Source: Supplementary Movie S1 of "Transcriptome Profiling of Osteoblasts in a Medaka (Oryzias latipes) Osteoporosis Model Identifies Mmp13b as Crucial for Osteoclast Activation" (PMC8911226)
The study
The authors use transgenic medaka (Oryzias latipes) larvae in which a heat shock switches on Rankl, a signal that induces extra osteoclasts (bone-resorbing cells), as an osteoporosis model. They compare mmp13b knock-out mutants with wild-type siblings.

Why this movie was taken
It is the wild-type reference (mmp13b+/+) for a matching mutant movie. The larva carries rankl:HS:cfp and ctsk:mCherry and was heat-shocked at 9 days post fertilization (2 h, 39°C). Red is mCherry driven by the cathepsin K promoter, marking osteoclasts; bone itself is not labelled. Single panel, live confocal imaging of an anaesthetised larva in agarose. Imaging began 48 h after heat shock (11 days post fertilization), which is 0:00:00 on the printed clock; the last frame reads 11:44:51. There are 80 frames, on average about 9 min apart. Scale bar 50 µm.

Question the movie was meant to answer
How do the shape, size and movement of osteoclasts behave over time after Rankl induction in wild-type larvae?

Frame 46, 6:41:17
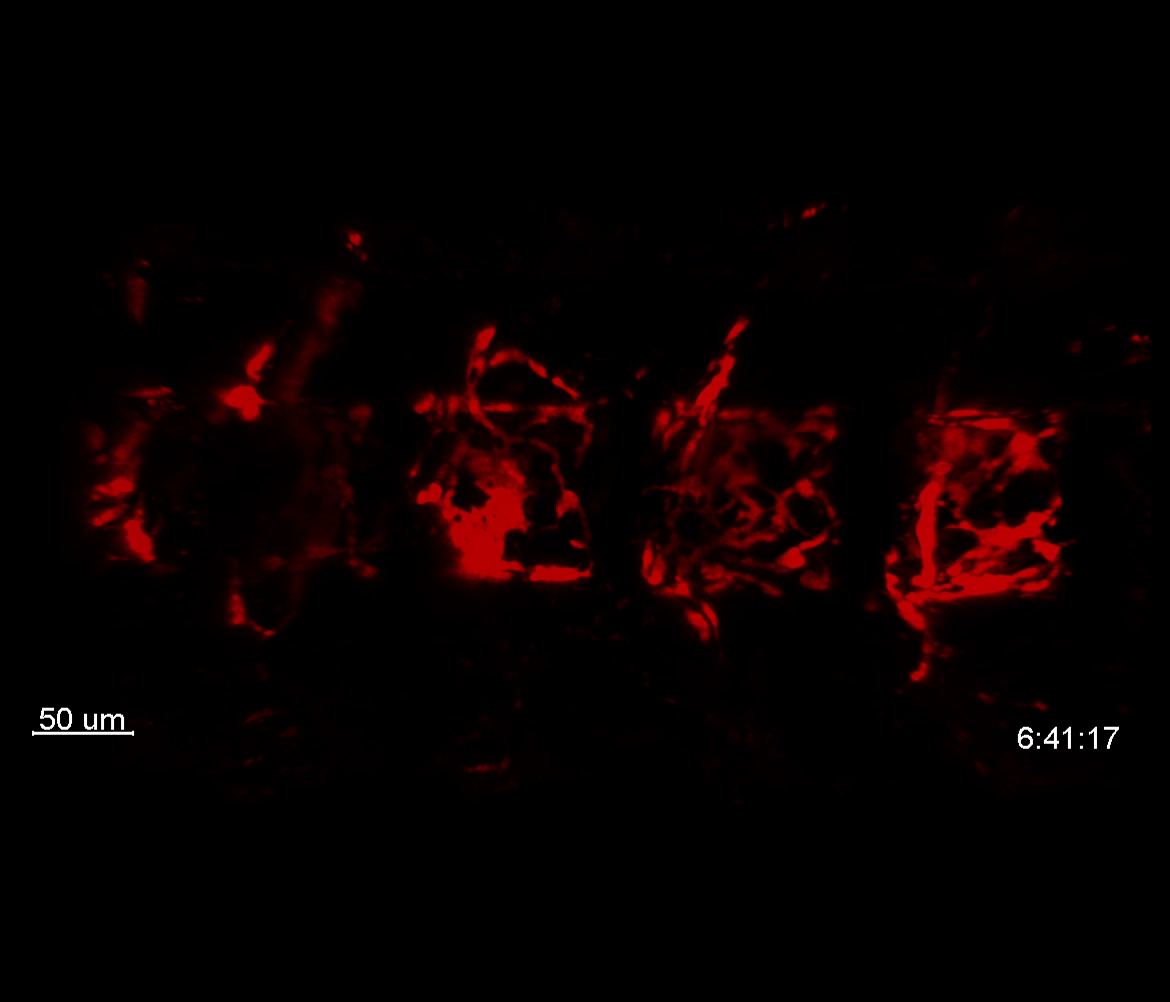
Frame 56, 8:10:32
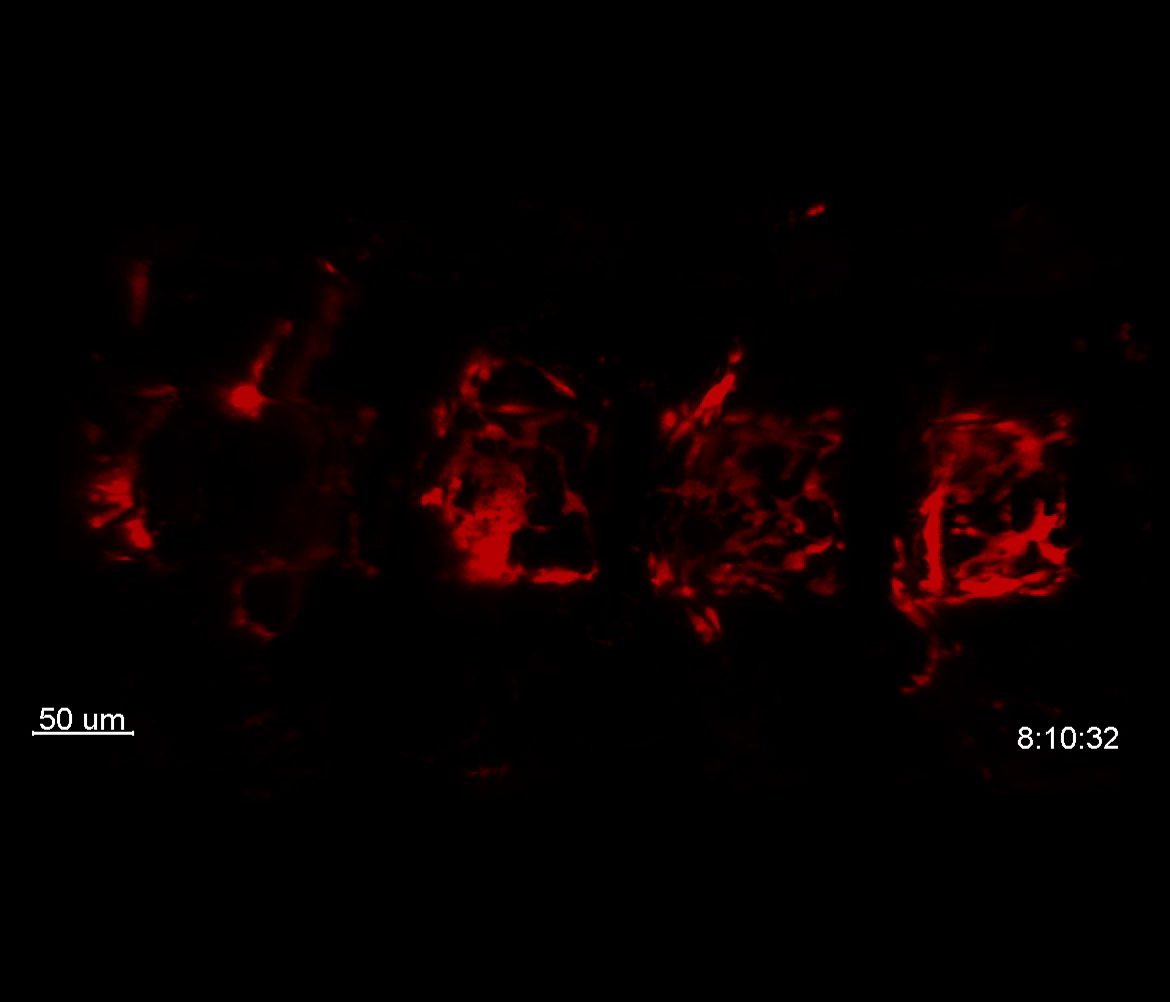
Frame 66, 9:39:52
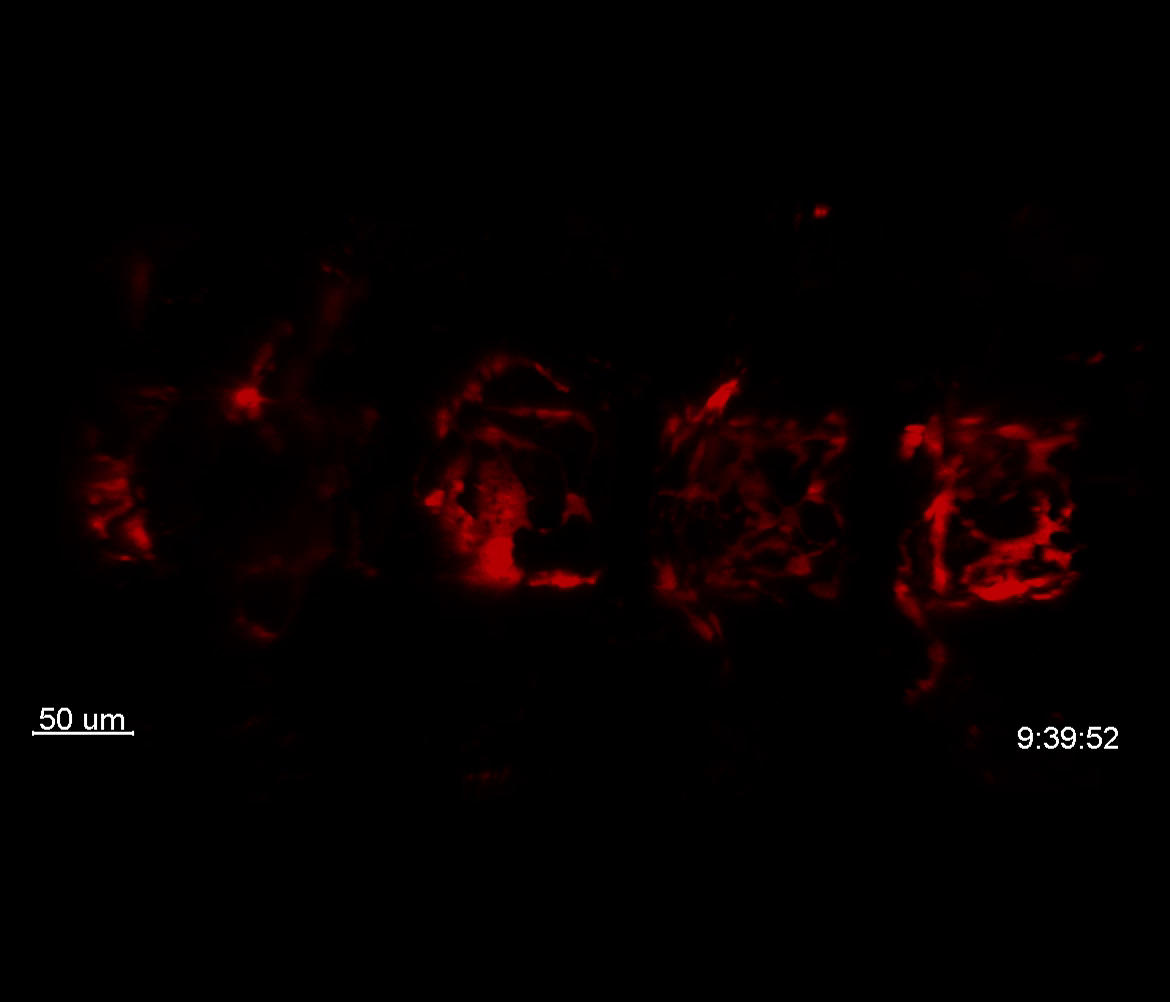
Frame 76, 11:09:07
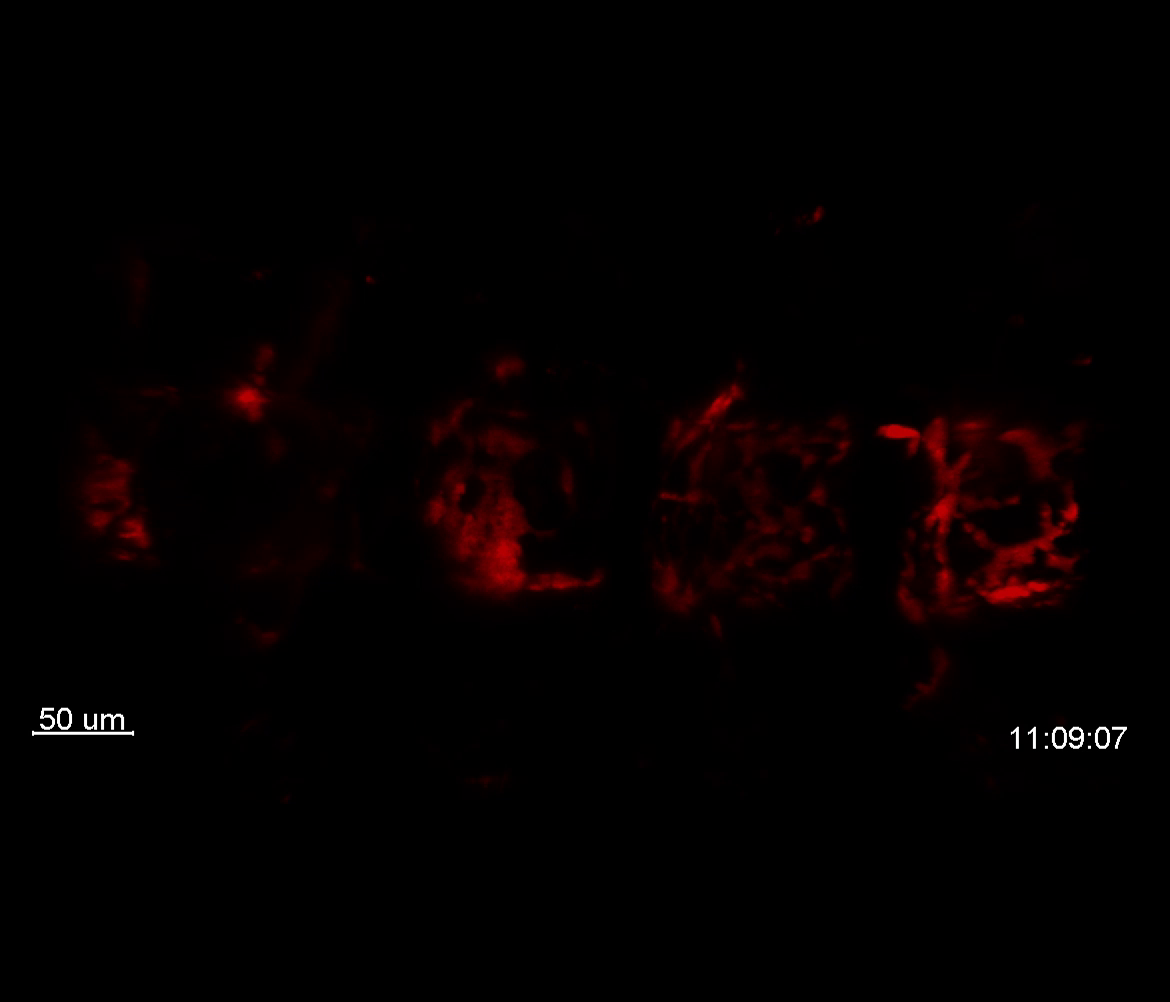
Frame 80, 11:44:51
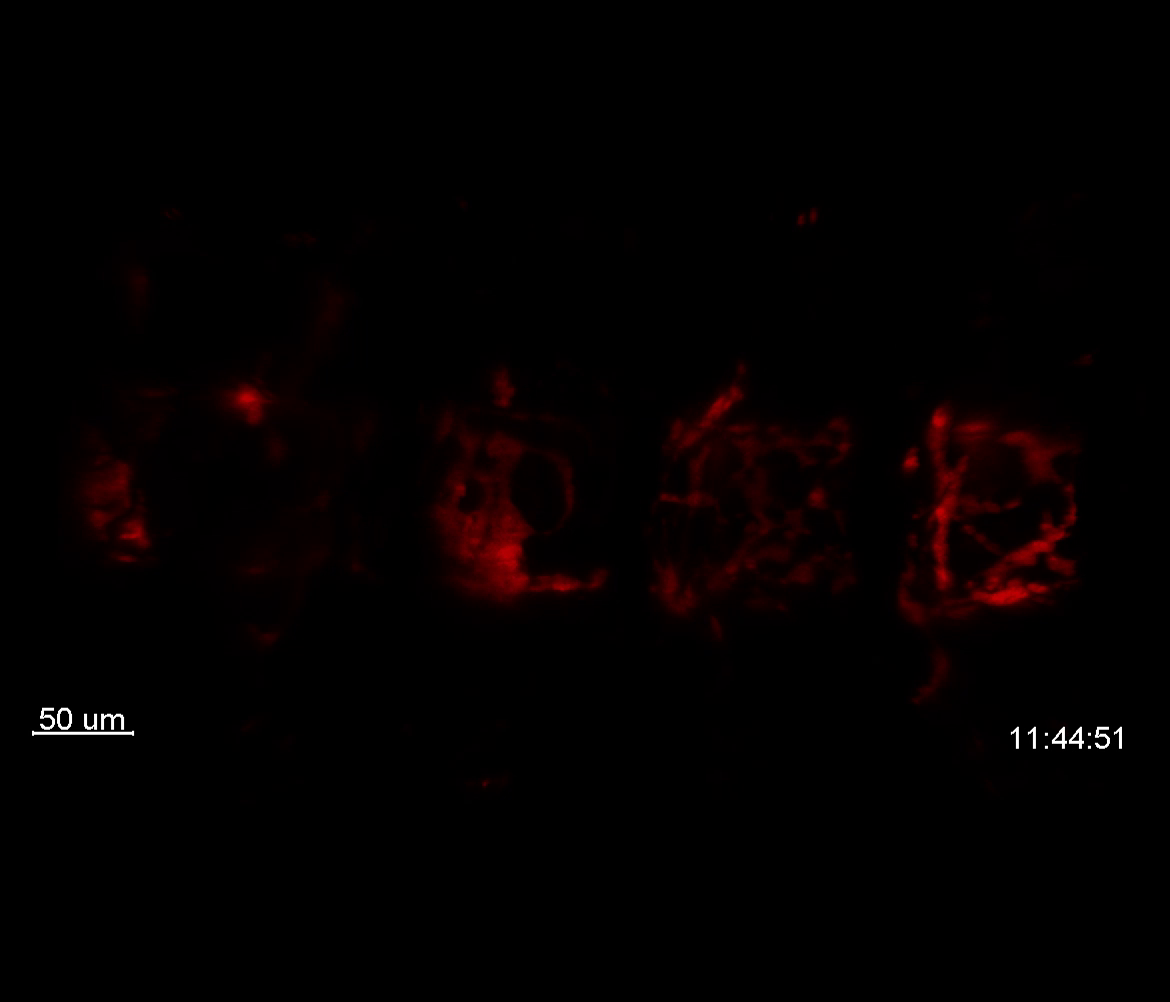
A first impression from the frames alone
The only clear intervertebral excursion follows a straight line at dorsal-rim level and goes out and back about twice before it is abandoned. The cell stays elongated along a line joining the dorsal corners of two vertebrae and does not wander into the rest of the gap. By the notes' timings it extends by about 10:06, shortens by 10:24, reaches almost 30 µm by 10:51, retracts by 11:09 and then folds against its own vertebra. At 10:42-11:00 the body is visibly separate from the vertebral cells. The straight path suggests a physical track, such as a ligament, vessel, nerve or the dorsal surface of the notochord sheath, and the reversals suggest probing with poor adhesion. The track and the reason for turning back are inference. One cell and about two cycles cannot establish a rhythm.

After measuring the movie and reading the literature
One bone-resorbing cell crosses spinal gap and returns
In one living fish larva, one cell carrying a bone-resorbing-cell label pushed its tip about 28 µm into the soft gap between two vertebrae, came within a few µm of the next vertebra's cells, and withdrew by nearly the same route within about an hour.

What is untested comes first. Whether the cell follows a track, and why it turns back, cannot be learned from one projected red channel. The one test available, repetition of the straight path in the mutant movie, came out against it (0 of 1).

Rankl-induced osteoclasts in this larva sit on the vertebrae and leave the discs dark. Late in the film one cell, in one of four gaps, departs from that. From 10:06 to 11:09 (frames 69-76) a bright cell 18-28 µm long lies in the third gap at dorsal-rim level. Its tip advances about 28 µm, its centre about 20 µm, and it ends within a few µm of the next vertebra's cells. For those eight frames its centre keeps within 0.5 µm of a line. The vertebrae stay registered, so this is not drift.

Two parts of the description change. There is one round trip, not two: the first 'retraction' is an 8 µm withdrawal of the tip while the rear edge advances, with the body still in the gap, though the centre does step back 2.7 µm. And the cell is not shown to belong to the neighbouring vertebra. Its place is nearly empty until frame 63; an arc brightens there, turns the dorsal corner, then runs straight, and the cell returns by that corner. Over its whole path it is not straight (3.4 µm rms). I infer arrival from another depth. The departure is less clear: total signal falls but the peak stays high to the end. A faint spot at the exit point leaves a thin tail possible.

A cell crawling lengthwise near the dorsal edge of a cylinder would draw a straight line in side view, so no special fibre or vessel is needed, and none is excluded. In the mutant a likely similar trip curves through mid-gap between 10:13 and 10:48. I linked it by eye, in a movie where cells are rounding and fragmenting, so it is weak evidence.

The peak of 26 nm/s is above the paper's late average near 2 nm/s, plotted only to 3 h, yet matches 97 µm/h cited for migrating rabbit osteoclasts.

The passages and figures I read in the paper do not describe the event. The nearest work, in the same model, reports macrophages on bone and not discs, with late recruits motile and ctsk-positive cells slower. Macrophages there eat dying osteoclasts, so a macrophage carrying red debris remains possible. What is new is one event: a single labelled cell making a single trip across a disc margin.

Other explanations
1. A physical track (ligament, segmental vessel, nerve): about 15%. FOR: 0.4-0.5 µm rms straight segment, same corner used twice. AGAINST: one traverse, no repetition in S2. The S2 path deviates 5.5 µm rms, but the fair comparison is the whole S1 path at 3.4 µm rms, so the contrast in straightness is modest; S2 is also a mutant and linked by eye.
2. Macrophage carrying mCherry from eaten osteoclasts: about 15%. FOR: macrophages eat apoptotic osteoclasts in this model (PMC7657398); it is the mobile class there. AGAINST: body looks uniformly filled, but saturation hides texture, so this is weak.
3. Protrusion of a vertebral osteoclast: about 5%. FOR: persistent faint spot at the exit point. AGAINST: the whole body including its rear moves, and signal starts from near zero.
4. Artefact (drift, splice, gain): about 1%. AGAINST: vertebrae stay registered within a few px while the tip moves 57 px.
Remainder: unlisted causes.

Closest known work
Nearest: PMC7657398 (passages opened). Same: medaka Rankl model, live imaging, macrophages almost exclusively on centra and not on non-mineralised discs, later recruits motile, ctsk-positive cells slower. Differs: no returned passage describes a ctsk-labelled cell entering a disc and turning back; its movies were not available to check. What is left as new is that single event.
PMC8911226 (source, opened): average speeds only.
PMC7938889 (opened): RANKL-stimulated mouse osteoclasts split into motile osteomorphs; mouse tibia, and no fission was seen here.
PMC5482982 (opened): osteoclasts move while resorbing at about 2 µm/h; cites a median 97 µm/h (about 27 nm/s) for pure migration of rabbit osteoclasts, so the peak of 25.8 nm/s is ordinary.
PMC4770141 (find-terms gave no match; abstract only): medaka osteoclast live imaging.

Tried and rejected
Two-cycle rhythm: rejected; one return and one mid-course contraction, though the centroid did step back 2.7 µm at f70. Drift or splice: rejected. Budding from the neighbouring cell: disfavoured, with a thin tail not excluded. Dorsal line as a general rule: not supported; S2 gap material lies at several levels and one likely excursion runs from y 536 to y 465. A second S2 candidate in gap 3 was left uncounted because it stays near the vertebral edge. Two searches, on osteoclasts near discs and on retraced macrophage migration, found nothing closer.

